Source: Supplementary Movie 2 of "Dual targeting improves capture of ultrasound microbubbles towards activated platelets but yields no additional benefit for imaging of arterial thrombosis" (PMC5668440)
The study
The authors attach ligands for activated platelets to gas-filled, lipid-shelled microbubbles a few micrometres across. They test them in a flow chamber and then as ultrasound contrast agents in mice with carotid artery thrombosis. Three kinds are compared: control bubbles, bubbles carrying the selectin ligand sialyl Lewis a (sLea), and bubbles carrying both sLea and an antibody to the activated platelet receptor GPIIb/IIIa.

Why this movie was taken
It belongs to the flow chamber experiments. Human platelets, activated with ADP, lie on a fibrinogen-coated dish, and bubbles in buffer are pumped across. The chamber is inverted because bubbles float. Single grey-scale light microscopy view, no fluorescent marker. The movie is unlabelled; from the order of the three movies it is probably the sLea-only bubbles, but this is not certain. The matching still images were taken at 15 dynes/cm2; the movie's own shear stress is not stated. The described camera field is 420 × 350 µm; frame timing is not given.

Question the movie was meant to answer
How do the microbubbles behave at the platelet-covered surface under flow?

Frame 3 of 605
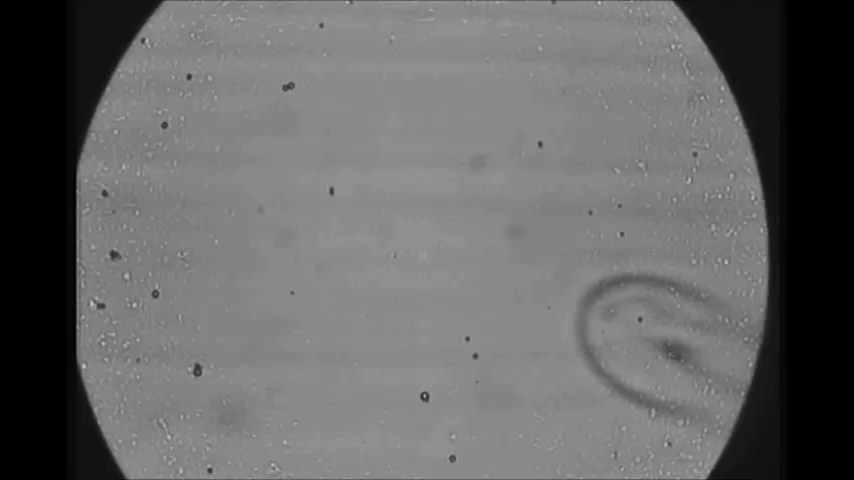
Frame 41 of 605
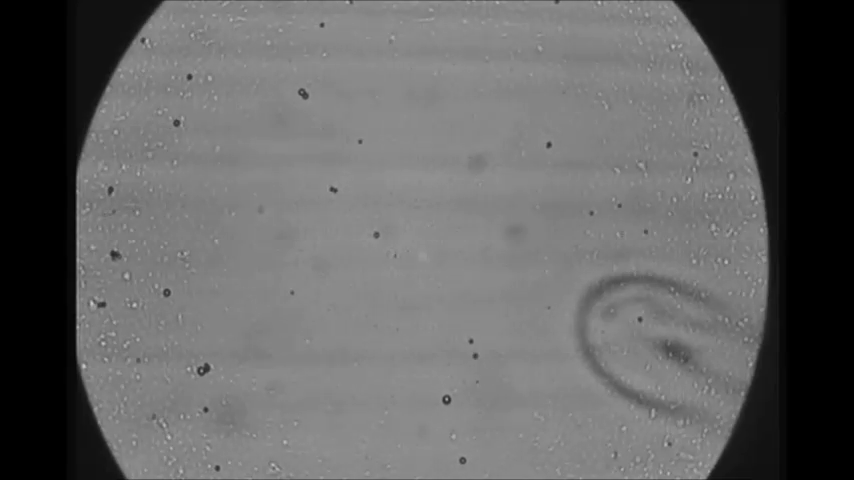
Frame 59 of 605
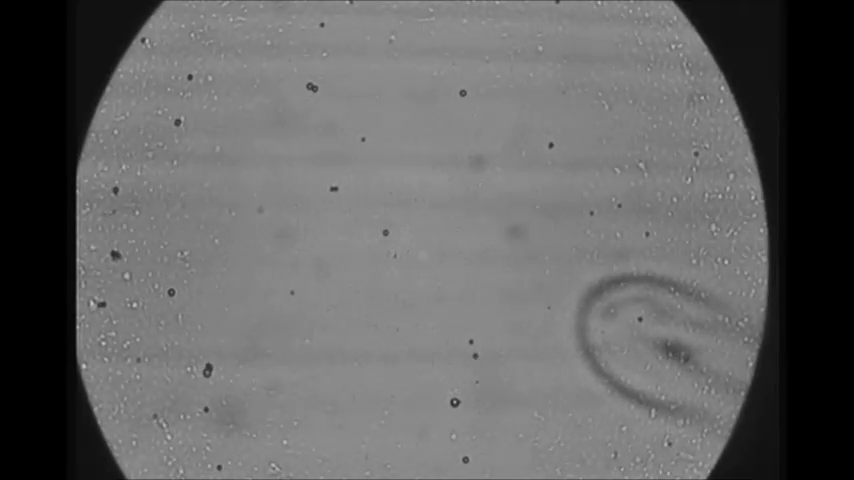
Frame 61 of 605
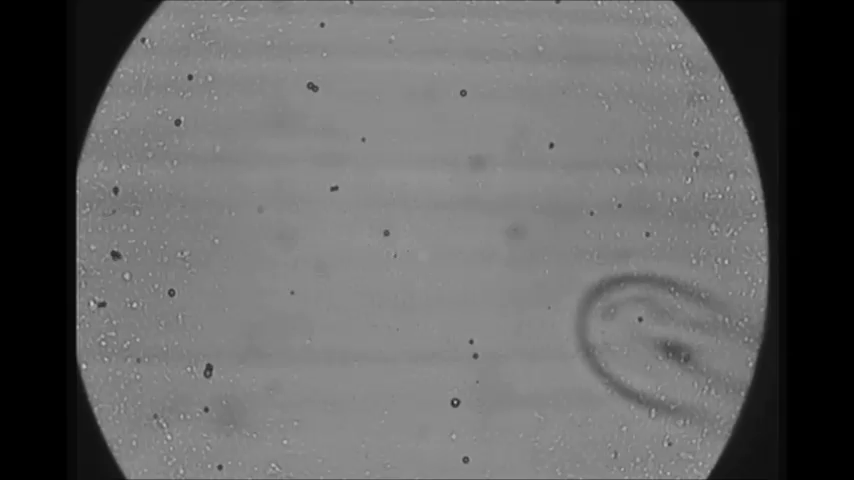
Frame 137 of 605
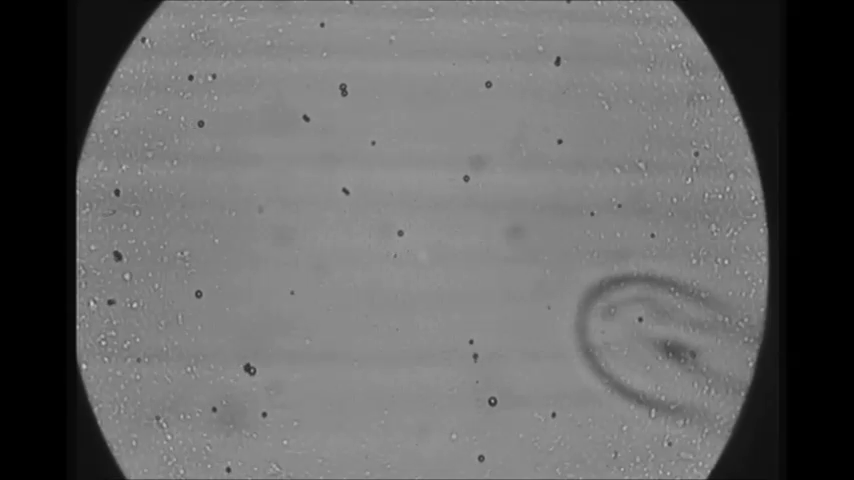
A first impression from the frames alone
A gas bubble turns about once per circumference travelled, as in rolling with little slip. Seen in frames, from the denser sampling described in the notes: the companion appears at the front, is hidden, appears behind and returns to the front near frames 53, 123, 169, 240 and 301. Each return comes about one circumference downstream of the last, although the time between returns varies. Established: cells roll on P-selectin by breaking rear bonds and forming front bonds. Inference: a lipid shell with ligands, without cytoskeleton or microvilli, seems enough for near no-slip rolling. This is strong for one marked bubble, but the ligand is only probably sLea.

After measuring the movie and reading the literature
A rolling bubble turns once per circumference travelled
One gas bubble with a small bump on its surface, creeping over platelets in flow, shows the bump at its front once for about every circumference it travels, as a wheel with little slip would.

The decisive biological tests, selectin blockade and a marked control bubble, cannot be run on these movies. The geometry can be tested, on one round marked bubble.

A bubble pulled along a wall can slide, drift while spinning slowly, or roll like a wheel. A small bump on the largest early bubble helps tell these apart. It travels with the ring and appears at the rear, is hidden, appears at the front, is hidden, and so on. All 18 events that could be scored alternate, about nine turns.

Five successive front-to-front distances are 30.9, 30.8, 29.8, 30.5 and 27.2 pixels, although the times range from 46 to 71 frames. The first 12 events give 29.97 +/- 0.34 pixels per turn. That fit predicts the next six, beyond the first reader's span, within a tenth of a turn; a fit to time runs up to 0.36 turn off. Shuffled controls never match the distance fit, and a weaker automatic signal agrees.

Some results are less kind. Scoring was by eye and not blind. If event times were wrong by 8 frames, distance would barely beat time for the first 12 events (57% of trials; 88% at 4 frames). A direct test that the outline changes only when the bubble advances was mixed: clear at one time lag of three. The automatic detector saw the bump in only 18% of samples.

The circumference is 28 to 35 pixels, depending on the optical edge, so one turn takes 0.87 to 1.06 circumferences. Free spinning near a wall would need about two (PMC5349612). Little slip is therefore right to about 15%. It is not a wheel on a fixed axle: the bump passes one side early and the other later. Rocking in step with travel is unlikely but not excluded. One other object, a non-round cluster, also alternates in 8 of 8 events.

That sLea bonds supply the grip is inference. Fig 2g shows a matching field for sLea bubbles.

The paper says these bubbles roll slowly but, in the passages and Figs 1 and 2 examined, measures no rotation. PMC5349612 measured traction rolling in cells on P-selectin and used PSGL-1-coated plastic beads as rolling controls, so rolling without a cytoskeleton is not new. What remains is one reading for a gas bubble on platelets: a sound, modest new case of known behaviour.

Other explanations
1. Rocking back and forth by half a turn while sliding, about 8%. For: silhouettes cannot separate it; centre darkness did not help (p=0.26). Against: it would have to reverse every half circumference for 18 events.
2. Free near-wall drift with shear-driven spin, about 3%. PMC5349612 gives normalised slope <=0.5 for detached cells and about 1 for traction, so about 57 px or more per turn; measured 30 px.
3. Spin about the viewing axis as the main motion, about 3%. It occurs in part (frames 3-31), but the bump is hidden over or under the ring between most views.
4. Turning at a steady rate in time, <=5%, overlapping with 2 and 3. Time scatter is larger and the time fit runs early on all 6 later events; however with +/-8 frame scoring error the two are poorly separated (57-79%).
5. Unrelated bubbles met in passing, or a compression artefact, <2%. The bump travels with the ring and nothing is left behind; no aliasing.

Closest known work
PMC5349612 (opened): rotation and translation tracking of rolling HL-60 cells on P-selectin; v = r*omega under traction, normalised slope about 1, <=0.5 when detached; PSGL-1-coated 6 um polystyrene beads as rolling controls. Same: measurement, little-slip result, selectin, cell-free rolling. Different: cells and solid beads on purified P-selectin.
PMC5668440 (source, opened): same movie; slow rolling reported and earlier sLea microbubble rolling cited; no rotation.
PMC4968475 (opening only): computed motion of spheres near a wall; background.
Left as new: one distance-per-turn reading for a lipid-shelled gas bubble on platelets. Searches found no such measurement, but older subscription papers on microbubble rolling are outside this index.

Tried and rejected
Front-minus-rear darkness was biased by centring and missed most rear events. Central darkness did not tell over from under (p=0.26). The outline-change pause test was mixed (1 of 3 lags significant), so the earlier idea that the bump always pauses with the bubble is dropped. Jittering event times by +/-8 frames removes most of the distance-over-time advantage for the first 12 events (57%). Three movie 3 tracks chosen for advancing show rings without a lasting mark. Two movie 3 clusters and two doublets in the main movie plus one further elongated doublet turn irregularly, with in-plane swinging, and gave no slip ratio. The triplet has no traceable mark.

